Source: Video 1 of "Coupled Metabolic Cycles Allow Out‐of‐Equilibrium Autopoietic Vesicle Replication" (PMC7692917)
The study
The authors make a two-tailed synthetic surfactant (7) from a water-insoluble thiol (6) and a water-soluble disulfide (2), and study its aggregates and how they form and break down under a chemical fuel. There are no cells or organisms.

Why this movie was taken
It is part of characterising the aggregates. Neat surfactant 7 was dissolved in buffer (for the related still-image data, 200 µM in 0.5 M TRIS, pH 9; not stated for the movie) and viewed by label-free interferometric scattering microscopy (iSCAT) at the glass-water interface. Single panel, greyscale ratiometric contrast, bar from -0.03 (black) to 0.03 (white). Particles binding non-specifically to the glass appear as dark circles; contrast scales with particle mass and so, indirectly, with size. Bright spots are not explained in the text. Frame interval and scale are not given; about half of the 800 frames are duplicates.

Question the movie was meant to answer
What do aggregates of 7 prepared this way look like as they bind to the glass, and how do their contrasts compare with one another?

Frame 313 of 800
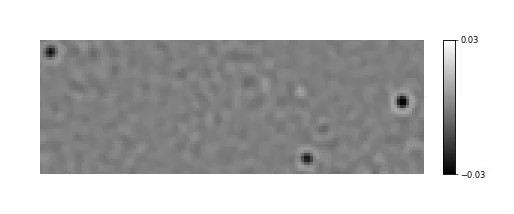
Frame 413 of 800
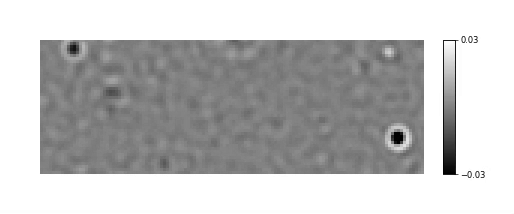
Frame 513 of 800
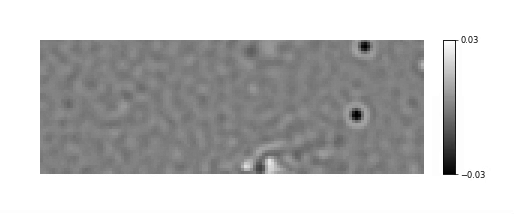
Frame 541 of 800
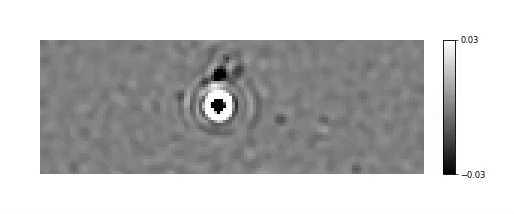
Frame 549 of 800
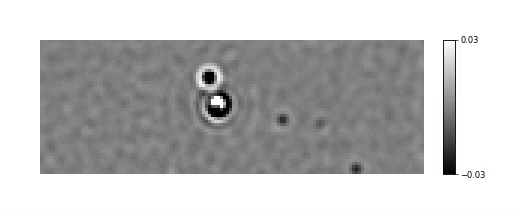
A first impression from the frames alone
One small patch of glass is active again and again for over 500 frames. Frames show: a heavy aggregate lands here at 251 and gives a saturated bright-dark pair at 365. Almost the same place then holds a light dark landing at 616, a bright spot at 685, a bright spot with a small dark partner at 725-730, a weak dark spot at 763 and a bright spot at 776. The alternating light site described at the end of the movie is therefore beside an old heavy landing and may have been active since about 616. Inference: the retained aggregate may rock or switch between two contact points a short distance apart. It may instead repeatedly hold and release a light partner, or the patch may be a sticky or rough spot on the glass. With about 220 landings, one or two chance arrivals this close are expected, so the evidence is the whole series with its sign reversals, not one repeat.

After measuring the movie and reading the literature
One stuck object shifts in place all movie
One spot on the glass (1 site in 1 movie) keeps flickering in the way expected if something stuck there shifts sideways in place, and it already did so at the start, before a large particle landed beside it.

First, the limits. This is one site in one movie. The second video, of a different preparation, gave no match among 10 candidate positions, and there is no replicate, no raw intensity and no passivated glass. What the object is cannot be tested here.

Each image displays only change, so a stuck, still particle vanishes, and one that shifts returns as a dark/bright pair. The first reader saw repeated activity by the heavy landing of frame 251 and suggested that this aggregate rocks between two contact points.

The events are real, but they come from at least two neighbouring places. Most of the weak ones belong to a site centred 4.5 native pixels from the landing. It is active from frame 3: 12 of its 31 weak events precede the landing. The heavy aggregate therefore did not cause it. The site is exceptional: a field median of 1 event and a 99th percentile of 10, dipole z = 24.6 against 7.8 for the next site, and none of 866 overlapping grid positions elsewhere approaches its antisymmetric power. Individually its signals are weak; a stricter filter leaves none after frame 375.

Its variance forms a ring, and its two main modes of change are perpendicular dark/bright pairs of similar weight. Added to quiet patches, simulated binding and release round a ring gives an antisymmetric to symmetric ratio below 1 on average; the site gives 3.2 (2.2-4.7). A two-point hop gives one dominant mode, not two. A wobble with a 10% brightness change fits, with ratio 3.9. So does a wobble with some binding, 2.9. A purely sideways wobble does not fit (about 20), and hopping among three or four points is not excluded (6.5-6.7). The supported statement is therefore that one retained object mainly moves sideways around a fixed point, with some further change. Stage jitter is unlikely, since 57 other retained heavy landings show no matching motion, but a very bright fixed defect remains possible.

The 251 aggregate itself shows one clear shift at 363-371. Later changes close to it are suggestive only, since 3.2% of random discs do as well.

The iSCAT text, Figures 2-4 and supplement pages 8-9 do not report this. The nearest paper opened describes persistent flicker of deliberately tethered virions; confined jiggling of particles stuck to glass is also known. This is an ordinary phenomenon in a new sample, useful mainly as a caution that one loose object can add false landings and departures to automated counts; that effect on counting was not measured.

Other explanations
1. The 251 aggregate rocks and makes site A: rejected; 12 of 31 weak events come before it lands and the centres are 4.5 px apart; under 3%. It does show its own pair at 363-371.
2. Switching between exactly two points: simulation gives one dominant component (0.67, then 0.04) against 0.28 and 0.23; about 3%. Three or four points is not excluded and is counted within the best explanation.
3. Light partners held and released on a sticky patch, alone: simulated ratio at most 0.97 on average (95th percentile 1.16) against 3.2 (2.2-4.7); about 5%. As an added component it fits.
4. Stage or focus jitter on one very strong fixed scatterer: 57 retained heavy landings show median dipole power 1.10 times background, maximum 2.45, and mean correlation 0.02 and -0.00 with the site. A defect far brighter than the aggregates is not excluded; about 8%.
5. Chance arrivals: 31 events against a 99th percentile of 10, under 1% for A. For B, chance is possible (3.2%, chosen after the fact).
6. Duplicates or clipping: no duplicate kept frames; site A is below clipping.

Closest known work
Nearest: PMC13046394 (opened, passages). Same: virions held by DNA linkers flicker persistently at one place in interferometric scattering, and a moving particle is two-sided, positive and negative. Differs: designed tether, virus, photonic crystal; it says nonspecifically attached objects stay stationary.
PMC5491521 (opened, passages). Same: bacteria and abiotic particles adhering to glass show confined Brownian motion in a roughly circular pattern. Differs: bacteria, direct tracking.
PMC11240260 (opened, passages). Same: iSCAT of related self-reproducing vesicles; positive and negative contrast read as unbinding and binding. Differs: no residual motion mentioned in the passages read.
Left as new: only one example in a surfactant sample on glass without a designed tether, with the object unidentified. Searches in checks found nothing closer.

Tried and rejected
Link to the 251 landing: rejected by timing and position. Heavy landings in general making active sites: weak events per 100 kept frames 0.96 before and 1.32 after, excluding this site, and strong repeats 0.77 against 0.59 expected over 69 sites; not controlled for the general change in rate, so not claimed. Wobble weaker after 251: dipole power 31 +/- 5 before, 17 +/- 4 after, but the early block contains a strong episode at 125-155; not claimed. Pure sideways wobble: fails the mirror ratio. Elongated, two-state motion: the scatter of dipole scores shows one cloud, with heavy tails in x (kurtosis 2.2). Time course: autocorrelation is only slightly longer than that of noise, so no rate of motion is claimed.

